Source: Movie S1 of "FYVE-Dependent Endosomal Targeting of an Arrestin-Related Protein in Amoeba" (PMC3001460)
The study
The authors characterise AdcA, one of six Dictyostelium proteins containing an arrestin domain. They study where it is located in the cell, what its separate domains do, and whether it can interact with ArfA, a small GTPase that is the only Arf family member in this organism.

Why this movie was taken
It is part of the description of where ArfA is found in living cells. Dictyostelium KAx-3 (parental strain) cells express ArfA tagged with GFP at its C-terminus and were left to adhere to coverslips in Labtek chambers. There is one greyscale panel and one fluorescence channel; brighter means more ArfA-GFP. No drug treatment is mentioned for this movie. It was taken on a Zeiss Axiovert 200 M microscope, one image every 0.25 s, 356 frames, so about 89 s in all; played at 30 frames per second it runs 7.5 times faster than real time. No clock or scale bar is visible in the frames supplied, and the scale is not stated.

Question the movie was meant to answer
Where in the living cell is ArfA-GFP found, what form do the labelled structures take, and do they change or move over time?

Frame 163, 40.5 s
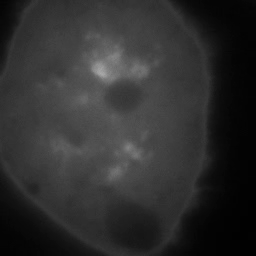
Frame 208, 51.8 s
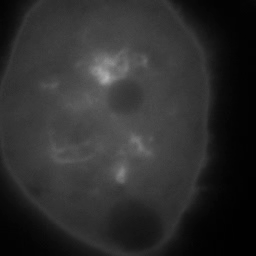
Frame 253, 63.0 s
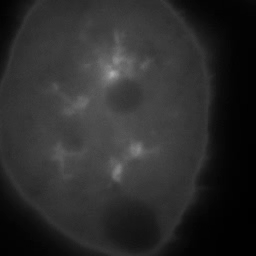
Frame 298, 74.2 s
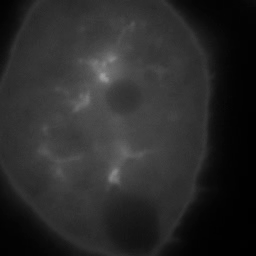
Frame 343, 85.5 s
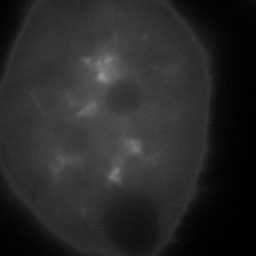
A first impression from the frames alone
A bright focus forms beside the central compartment and stays there while the rest of the sheet reorganises around it. Seen: from about 37 s ArfA signal concentrates at one corner, resolves briefly as a small ring at about 45-50 s, and then remains a bright spot at nearly the same place beside the compartment to the end. Sheets, V-shaped arms and long strands form and disappear around it. My notes found no matching rise in total signal of the upper membranes up to 40 s, so redistribution or folding fits better than new recruitment. Known: the Dictyostelium centrosome is attached to the nucleus and Golgi membranes gather near it. Inference: if the dark compartment is the nucleus, the spot could mark membrane anchored at the centrosome, from which tubules are pulled out along microtubules.

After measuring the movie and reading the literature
Golgi-like membrane gathers into a lasting bright knot
In the one amoeba filmed, a broad sheet of Golgi-like membrane marked by the protein ArfA draws together once into a bright knot beside a round dark body and keeps it for the last 42 seconds; the movie cannot show what holds the knot there.

The first thing to say is what could not be tested. This is one cell and one widefield plane, with no centrosome, nuclear or membrane marker and no second movie. My test for strands converging on the spot failed its positive controls twice. The anchoring idea is therefore neither supported nor excluded.

The observation itself holds, as one event. The largest ArfA-GFP patch is a broad, mobile sheet above a round dark compartment. After a steady start its brightest point wanders between corners. From about frame 149 it settles at the left corner, steps towards the compartment at frame 188 (46.8 s) and stays about 8.5 px from its edge for the last 42 s, while arms and long strands form and vanish. It is not fixed: it slides over some 15 x 6 px. The ring at 45-50 s is visible by eye but near the resolution limit.

The membrane signal is concentrated rather than gained. The share of upper-region excess within 7 px of the peak goes from 0.088 and then 0.069 to 0.115, in the same order at 9 of 9 settings, while the region's mean falls from 1.63 to 1.43 times cytosol. The peak is no stronger than in the first seconds, when it was also steady, but elsewhere. Redistribution or folding, with some loss of the surrounding sheet, is the best reading. A change in height is the main rival: the compartment's lower rim loses a quarter of its sharpness over frames 107-142, just before the spot forms, although the cell edge does not blur.

The position suits a centrosome: in Dictyostelium it is tied to the nucleus and the Golgi gathers around it through dynein. The paper shows a compact ArfA patch, matching a Golgi antibody, against the stained nucleus of a fixed cell. The compartment keeps a constant radius and is less dark than the large vacuole, which fits a nucleus without proving it. Against a special site, 2 of 5 patches end as steady nodes, and the second lies far from this compartment. A second centrosome in a multinucleate cell could rescue the idea but is untested. Movement in the upper region also halves during the movie, so general slowing may contribute, though 3 of 5 patches keep jumping.

The paper reports the perinuclear patch and moving tubules and prints only frames 9-24. What remains new is small: the timing of one sheet becoming one node. A centrosome and a nuclear marker, with z-stacks, would decide the cause.

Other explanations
1. Centrosome-anchored Golgi with tubules drawn along microtubules (compatible with the above; concerns why the node sits there). For: Dictyostelium centrosome attached to the nucleus with radial microtubules; Golgi arranged around it through dynein/dynactin; node beside a round body of constant radius. Against: no marker; 1 other patch of 5 is equally steady far from this compartment, and the focus slides along 30 deg of rim; by eye strands leave mainly from the arms. The convergence score was 68th-71st percentile in one form and 94th, best point within 2 x 6 px of the focus, in another, but neither form found planted strands, so neither counts. About 0.3.
2. Focus or cell-height change reveals one part of the sheet, or removes the rest. For: rim gradient drop; falling regional signal. Against: plasma-membrane gradient steady, compartment radius constant. About 0.25 as main cause.
3. General slowing, for example light damage, so nodes stop moving. For: upper-region movement halves, lower patch also settles. Against: 3 of 5 patches keep jumping (13-16 jumps) and arms still form; does not explain the compaction. About 0.15 as main cause of persistence.
4. New ArfA recruitment. For: signal at the fixed location rises. Against: regional excess falls and the peak does not beat its early value. About 0.1.
5. The compartment is a vacuole and the contact is incidental. For: no nuclear stain, other dark round bodies. Against: constant radius; centre 0.96-1.02 of thin-edge cytoplasm against 0.33-0.46 in the bottom vacuole, a comparison weakened by thickness, since local surroundings are 1.35-1.5. About 0.25.

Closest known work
Nearest: PMC8534566, The Dictyostelium Centrosome (opened in passages): the Golgi is arranged around the centrosome through dynein/dynactin. Same: expected arrangement. Differs: no ArfA and no sheet-to-node time course in the passages read.
PMC3001460 (source; opened in passages): compact perinuclear ArfA patch and moving tubules; this compaction not described.
PMC5946106 (opened in passages): interphase centrosome attached to the nucleus, radial microtubules; no Golgi passage returned.
PMC2797641 (opened in passages): ArfA and ArfGAPs; no ArfA localisation in the passages returned.
Left as new: only the timing, in one cell, of one sheet becoming a node over roughly 10 s.

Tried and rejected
Compartment segmentation in checks was mis-centred or biased by the bright halo; positions relative to it were dropped for the circle fit. Strand-convergence test: first form 68th-71st percentile but planted strands were not found; second form 94th percentile with no planted strands, yet planting strands lowered the score to the 59th-86th percentile, so the test is invalid and used neither way. Bleaching was handled by dividing by cytosol minus outside; cytosol fell 62 to 52. Frame 1 is blocky from compression and the peak dips briefly at about 2.5-2.8 s, possibly a defocus; both lie outside the interval. My earlier statement that the other patches did not change in step was withdrawn: the lower one did settle.

